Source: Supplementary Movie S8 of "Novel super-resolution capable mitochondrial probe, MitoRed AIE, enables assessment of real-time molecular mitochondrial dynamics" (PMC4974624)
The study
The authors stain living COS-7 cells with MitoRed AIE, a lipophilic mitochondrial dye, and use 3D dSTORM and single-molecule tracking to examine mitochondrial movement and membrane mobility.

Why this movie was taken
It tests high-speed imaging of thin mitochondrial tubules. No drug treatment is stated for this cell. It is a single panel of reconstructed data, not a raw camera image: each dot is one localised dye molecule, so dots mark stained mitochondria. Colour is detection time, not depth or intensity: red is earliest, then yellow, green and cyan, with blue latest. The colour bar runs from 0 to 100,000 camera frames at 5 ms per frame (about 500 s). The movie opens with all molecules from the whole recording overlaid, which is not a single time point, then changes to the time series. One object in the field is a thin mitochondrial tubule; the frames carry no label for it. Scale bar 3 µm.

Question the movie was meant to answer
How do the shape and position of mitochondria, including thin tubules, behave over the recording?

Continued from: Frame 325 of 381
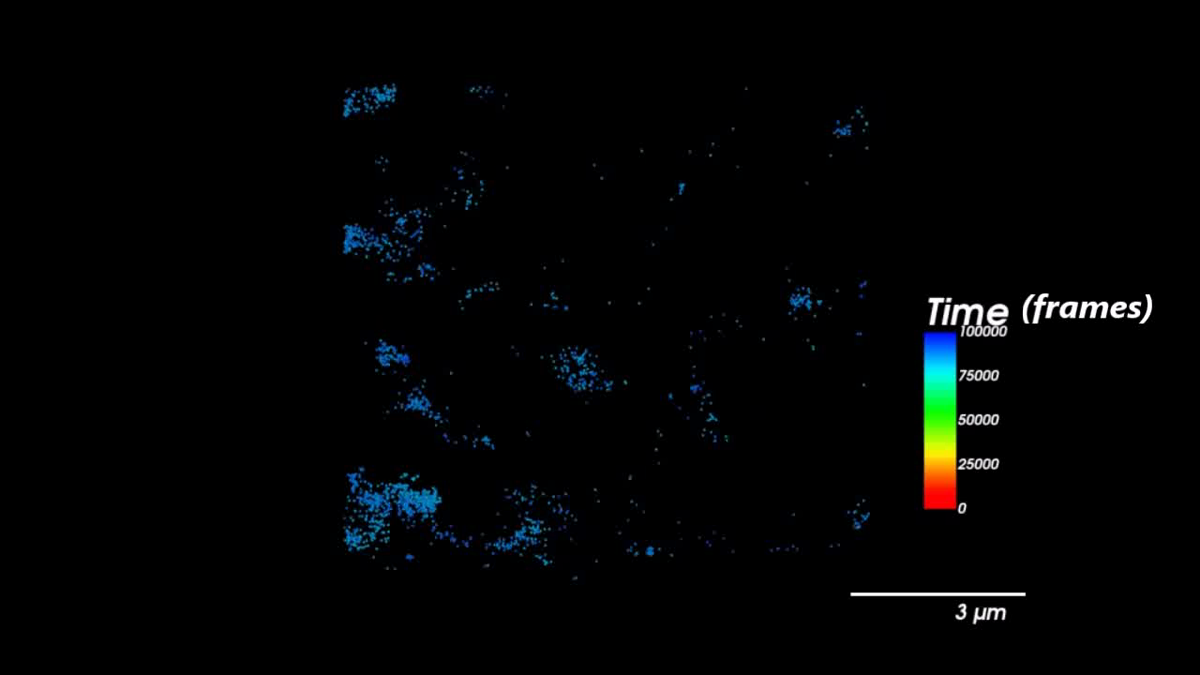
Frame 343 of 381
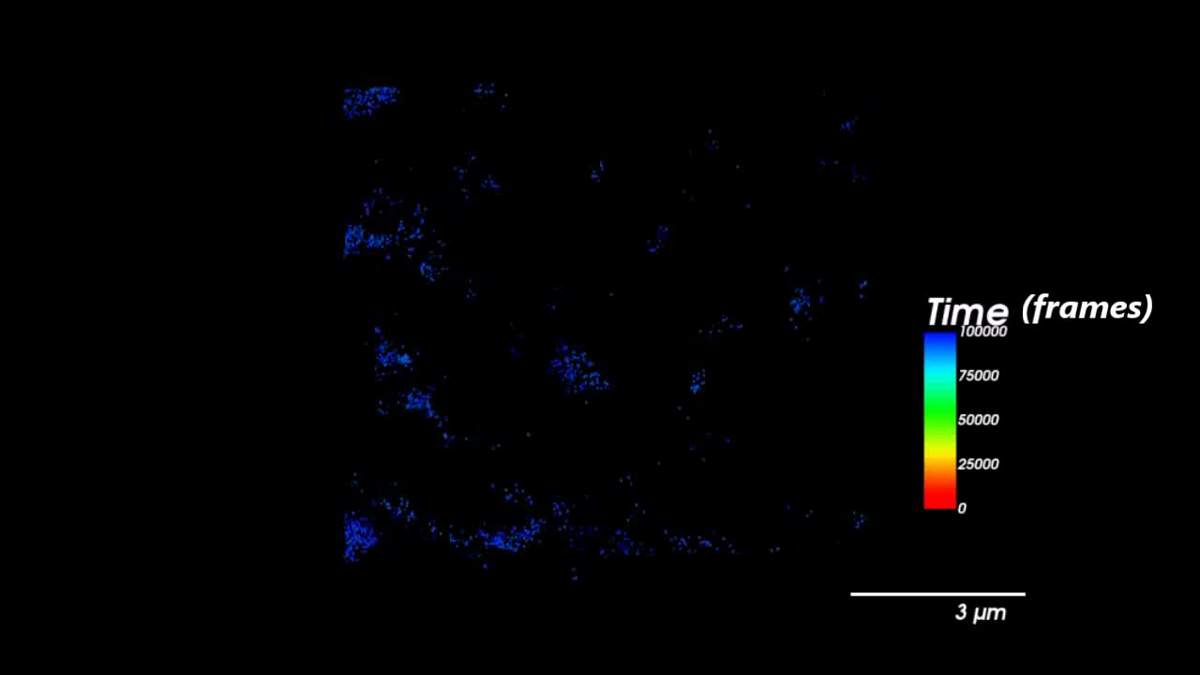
The large lower-left mitochondrion has lost its upper bar and is now concentrated in the part of its old core nearest the field corner. The bar thins from its lobe end back toward the corner and is almost gone midway through the interval, barely refreshed. Meanwhile, later MitoRed AIE detections (roughly 470–500 s) pack a body about 0.5 µm wide that is cut off by the field edge and lies almost wholly within the core's former outline. One organelle may have withdrawn its lobe and drawn in toward the corner, perhaps pulled by motors, but a bar that left focus beside a lasting corner portion would look similar. Dye exhaustion across the whole field would not explain the dense refilling there.

Along the lower edge, the cluster refreshes and fresh molecules fill more of a sparse row now about 5 µm long. Its left part still follows the curved band seen at the start, which strengthens the case for a thin, weakly labelled tubule, although gaps leave its continuity unproven.

The compact body and the right-of-centre cluster refresh in place, so the movement is local. The upper-right clusters mostly expire, consistent with departure, focus loss or fading dye.

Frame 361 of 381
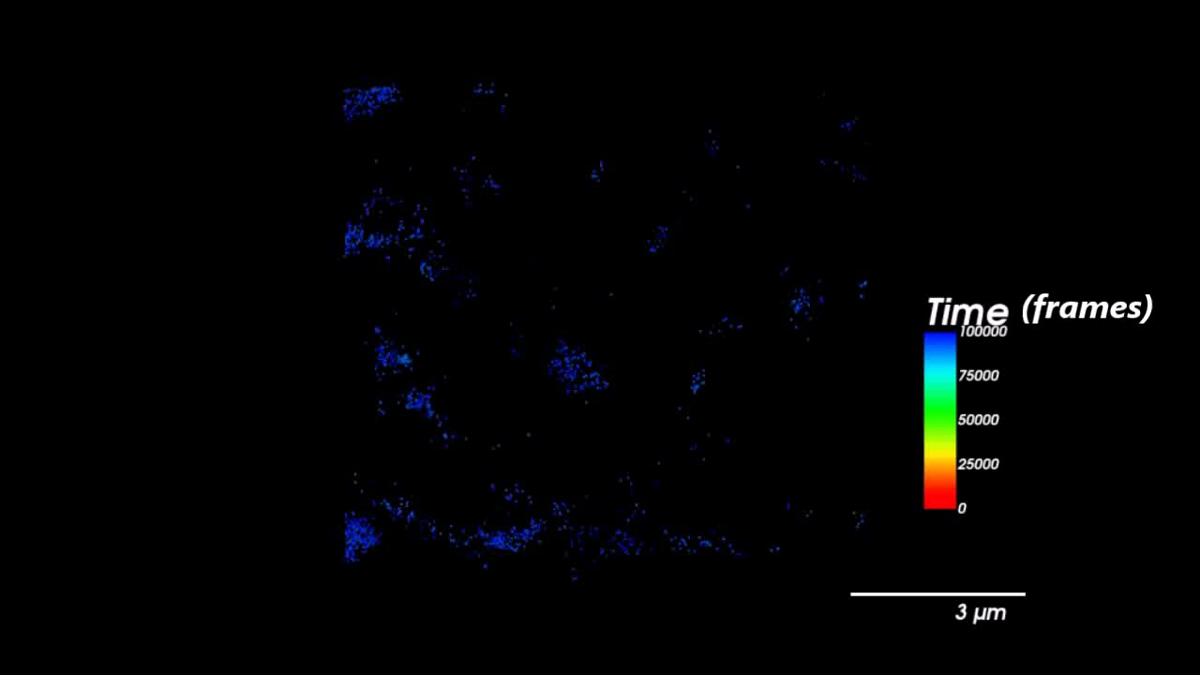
The mitochondria show no clear change here, and little or no biological time has probably passed. Most individual MitoRed AIE molecules keep their positions in the compact body, the right-of-centre cluster and the lower-edge row. At most, the corner body and the compact body gain a few very late detections (near 500 s) early on, and then nothing more is added. Dye that was still blinking and diffusing in living membrane would give a new scatter of positions, so this is most likely the last set of detections held on display as the recording ends.

The stillness is therefore not evidence that the organelles have become anchored. The corner body keeps its place, but this does not test whether it is the withdrawn lower-left mitochondrion or a separate organelle. The gaps in the lower-edge row also stay unfilled, so a continuous thin tubule there remains probable at best.

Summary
COS-7 mitochondria are double-membraned organelles whose position reflects a balance between motor transport on the cytoskeleton and anchoring, while pulling, fusion and fission reshape them. Here, MitoRed AIE molecules mapped their membranes for about 500 s, and neighbours only micrometres apart behaved differently. The compact body stayed in place throughout, with small local adjustments. The area covered by detections fell about fourfold, so late disappearances are weak evidence of departure.

Others were mobile. From about 120 s, a mitochondrion probably entered at lower right and ran along a narrow track of nearly 6 µm at roughly 0.15 µm/s. It veered, stopped and backed slightly by about 150-185 s, then was no longer detected there. The upper-left rod and crescent were dense only briefly. Right of centre, an organelle apparently moved upward in steps at about 200-250 s, and another shifted at the upper-right edge at about 320-400 s. The large lower-left mitochondrion gained a lobe from about 280 s, which was gone by about 470-490 s, leaving density in the corner part of its old core. Motors, microtubules and actin were not labelled.

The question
Partly. Mitochondria combine lasting occupancy with brief, directed movements and local bending. Frames 157, 202, 256 and 361 show the compact body persisting, and frames 202, 256 and 361 show the lower-left lobe forming and later disappearing.

For thin tubules the answer is weaker. The line in the pooled map (frame 1) is only 0.1-0.15 µm wide along its outer half. It filled progressively from the field edge (frames 166-181), then expired unrefreshed from the rear (frames 190-202). This favours a short, narrow organelle sliding past over a lasting tubule of nearly 5 µm. A few molecules recurred along the path afterwards, so a dim tail is not excluded. A second candidate is the curved band joining the lower-left body to the lower-edge cluster (frame 55). Its link faded by frame 157, and sparse molecules retraced it at frames 325-361; a persistent or re-formed tubule is likely, but its continuity is unproven. The published legend speaks of fragmentation, but neither fission nor fusion was resolved.

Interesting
1. The lower-track mitochondrion advanced, changed course and backed up slightly. As detections stopped there, they passed in turn to the streak above, the right-of-centre rod, its upper body, the arc and the upper-right edge (frames 199-253). One organelle may have made the whole journey. Confidence is moderate for the run and turn, low for the reversal, single identity and mechanism. Follow a photoactivated mitochondrion with labelled microtubules, then depolymerise them or inhibit kinesin or dynein.

2. Dense bodies often appeared where sparse molecules already lay, and sparse molecules remained or returned after they left (the central rod and the curved band). Mitochondria may reuse routes beside dim mitochondrial or other stained membrane, but focus changes or dye bursts could explain it. Confidence is high in the pattern, low in its cause. Co-label the matrix and ER, and image in 3D.

3. The compact body stayed while close neighbours moved, so it may be tethered to actin, microtubules or ER. Confidence is high for persistence, low for tethering. Label those partners and test whether disrupting each releases it, while monitoring membrane potential, since light alone can damage mitochondria and a companion movie of this paper is titled light-induced fragmentation.

